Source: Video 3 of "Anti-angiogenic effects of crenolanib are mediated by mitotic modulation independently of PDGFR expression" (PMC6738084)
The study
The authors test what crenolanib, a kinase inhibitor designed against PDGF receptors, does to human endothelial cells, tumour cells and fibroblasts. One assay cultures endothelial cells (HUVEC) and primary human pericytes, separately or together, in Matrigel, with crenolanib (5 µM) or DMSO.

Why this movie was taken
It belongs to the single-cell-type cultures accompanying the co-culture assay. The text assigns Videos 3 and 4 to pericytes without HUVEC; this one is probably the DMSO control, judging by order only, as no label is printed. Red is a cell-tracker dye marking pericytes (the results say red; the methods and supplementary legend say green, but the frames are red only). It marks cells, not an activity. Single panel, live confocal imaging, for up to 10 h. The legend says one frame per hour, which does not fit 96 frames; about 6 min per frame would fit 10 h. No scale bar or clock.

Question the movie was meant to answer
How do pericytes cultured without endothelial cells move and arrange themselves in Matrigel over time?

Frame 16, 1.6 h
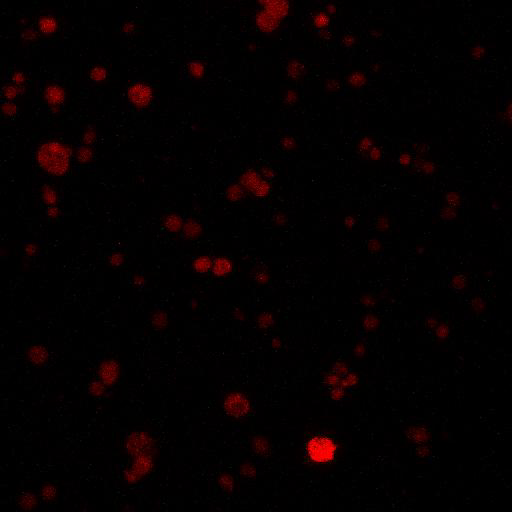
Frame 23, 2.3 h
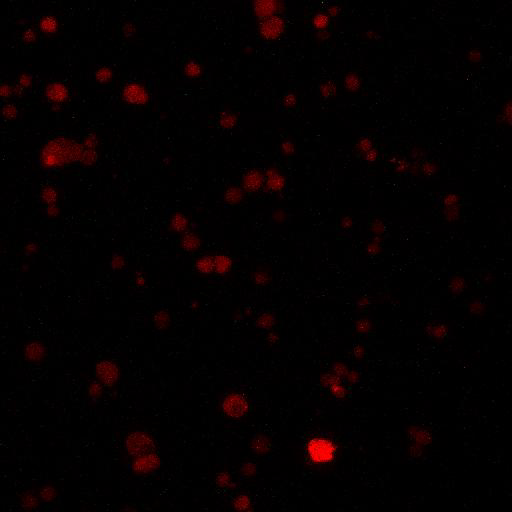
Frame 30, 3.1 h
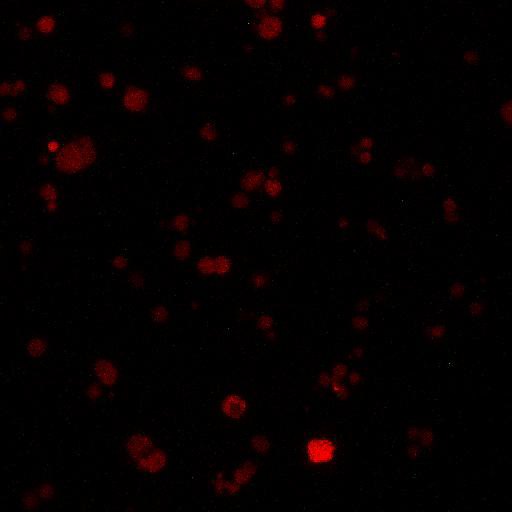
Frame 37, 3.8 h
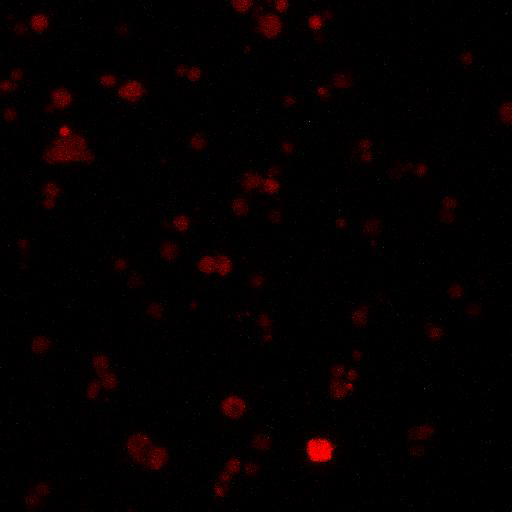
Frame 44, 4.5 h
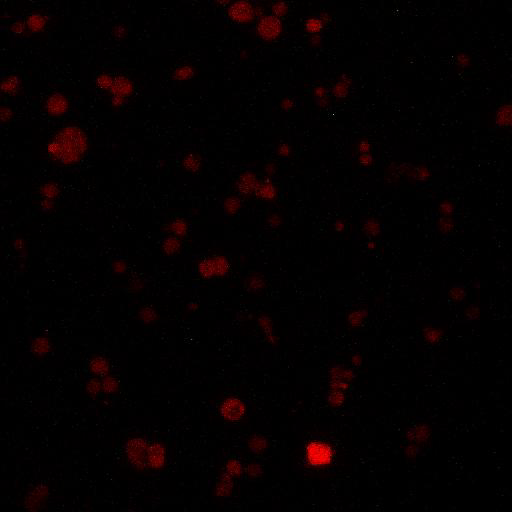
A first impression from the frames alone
One round cell probably makes both long trips, with a run, a pause and a second run, then stops at a pair. The notes describe a traveller at about 2.0-2.3 h and another that joins a pair by about 5.4 h. In the close-ups the first cell can be followed through 2.5, 2.8, 3.1 and 3.4 h, and it appears to be the same cell. It runs fast around 2.0-2.3 h, creeps until about 3.4 h, barely moves until about 4.2 h, then runs in a nearly straight line to the pair by 5.4 h. The whole route is roughly ten or more of its own diameters by eye. After contact it stays with the pair to the end. It looks round throughout, with no resolved process. Inference: this run-pause-run pattern, with the second run ending on other cells, fits intermittent amoeboid motility with contact arrest better than steady flow of fluid. Passive release from pockets in loose gel remains possible, and one capture does not show attraction.

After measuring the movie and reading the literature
One round pericyte runs, pauses, then joins a pair
In a gel culture of pericytes alone, one round cell out of roughly 80 travels about 13 of its own diameters in separate runs and rests, then stops beside two touching cells; what moves it, and whether it sought them, cannot be told.

The observation holds: one cell, of about 70-80 tracked at any time, makes both trips. Most pericytes here are round and nearly stationary, with a median step near 1 px per frame. This one, about 15 px wide, hops at frames 3-5, rests until 17, then runs 84 px in a straight line by frame 24, with a peak of 23 px in one frame. It creeps 30 px, rests at frames 32-41, and runs 59 px nearly straight to two touching cells, where it stops at about frame 52. It is still there at frame 96. An identity swap between 2.5 and 4.2 h would have refuted the finding; the cell is isolated and almost immobile then, and no swap is seen.

The cause is untested: there are no beads, no depth record, no actin reporter and no inhibitor. Steady field-wide flow or drift is very unlikely, since tracked cells within 70 px move only a few pixels while it runs. To that extent the reader is right.

Several measurements speak against amoeboid motility as a conclusion. No bleb or tail is resolved, and the cell is only slightly longer in runs, 1.12-1.13 against 1.07. Its signal rises in the fast run while the field bleaches, so it probably changes depth, as settling or rolling would do. Smaller round bodies make straight runs of 98 and 105 px, and one comes to rest on a cell. Two small bodies move down-left near the target around its early hop and just before its first run, so a local disturbance is possible there. Yet the target rests at frames 6-11 while one of them travels on, and no such body was found in the second run. I put cell-autonomous motility at about 38%, local passive transport at 35% and pulling by thin processes or gel traction at 20%.

Attraction is not shown. The last heading was 6 degrees from the pair, but 35% of directions would have met a cell within reach, and there was one arrival. Adhesion on contact is the safer reading.

The pattern was not established in Video 4, the only usable comparison, where cells with processes join more slowly. The paper says only that pericytes alone form no cords; the image of Supplementary Fig. 3B could not be opened. The nearest paper I opened reports directed joining of airway smooth muscle cells on Matrigel-collagen. What is left as new is one well-followed pericyte.

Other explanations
1. Local passive transport (rolling or settling on gel, release from a pocket, local fluid movement): about 35%. FOR: Methods add cells to already polymerised Matrigel, although the main text also speaks of premixing; the cell comes into focus as it runs; small bodies travel fast, two of them down-left near the target at about the time it moves. AGAINST: the target rests in f6-11 while one of those bodies goes on down-left, about 55-95 px away; tracked neighbours stay; no co-mover found in the second run; directions of 16 chains give a resultant of only 0.39. Flow in another depth plane cannot be excluded.

2. Pulling by an unresolved thin process or gel traction: about 20%. FOR: straight path; last leg 6 degrees from the pair; a small body ends on a cell; the dye shows processes in Video 4; airway smooth muscle cells show traction-guided movement on Matrigel-collagen. AGAINST: no tether at tenfold gain or in aligned averages; no reciprocal displacement of neighbours.

3. Identity swap: under 5%; checked frame by frame.

4. Drift, stage jumps or repeated frames: under 2%.

5. Attraction to the pair, as an addition to any of these: about 10%; one event cannot separate it from chance encounter.

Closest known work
Nearest opened: PMC11118126 (passages read): airway smooth muscle cells on Matrigel with collagen migrate directionally and form branches through traction. Same: contractile cells on a Matrigel gel joining others. Differs: collagen added, frames every 0.5 h, network formed; no round run-pause cell in the passages read.
PMC4328143 (passages read): stable-bleb zebrafish cells, 17 um/min under confinement, contractility-driven stochastic switch. Same: round, fast, persistent. Differs: cell type, confinement, blebs and cortex imaged.
PMC9424768 (not opened, abstract only): same airway smooth muscle model.
PMC11219904 (not opened, abstract only): human pericytes invading 3D collagen and recruited to tubes.
Left as new: only the description of one round pericyte with run-pause-run motion in endothelium-free Matrigel; not found in seven searches of the openly licensed subset, which is weak evidence of absence.

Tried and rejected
Rejected: stage drift and repeated frames; identity swap.
Not found: co-motion of tracked neighbours; tether or tail.
Came out against the reader or weakened the case: fast small bodies near the target; probable depth change; 35% chance contact for the last leg, and 57% and 69% for the earlier starts.
Limits: the fast-mover census (16 chains in the main movie, 10 in Video 4) recovers the target's runs (f19-24, f43-50), so it finds a known case, but some chains are linking errors near clusters and were not all checked. Alternating steps are unexplained. Tracking in Videos 1, 2, 5, 6 is dominated by noise or crowding.

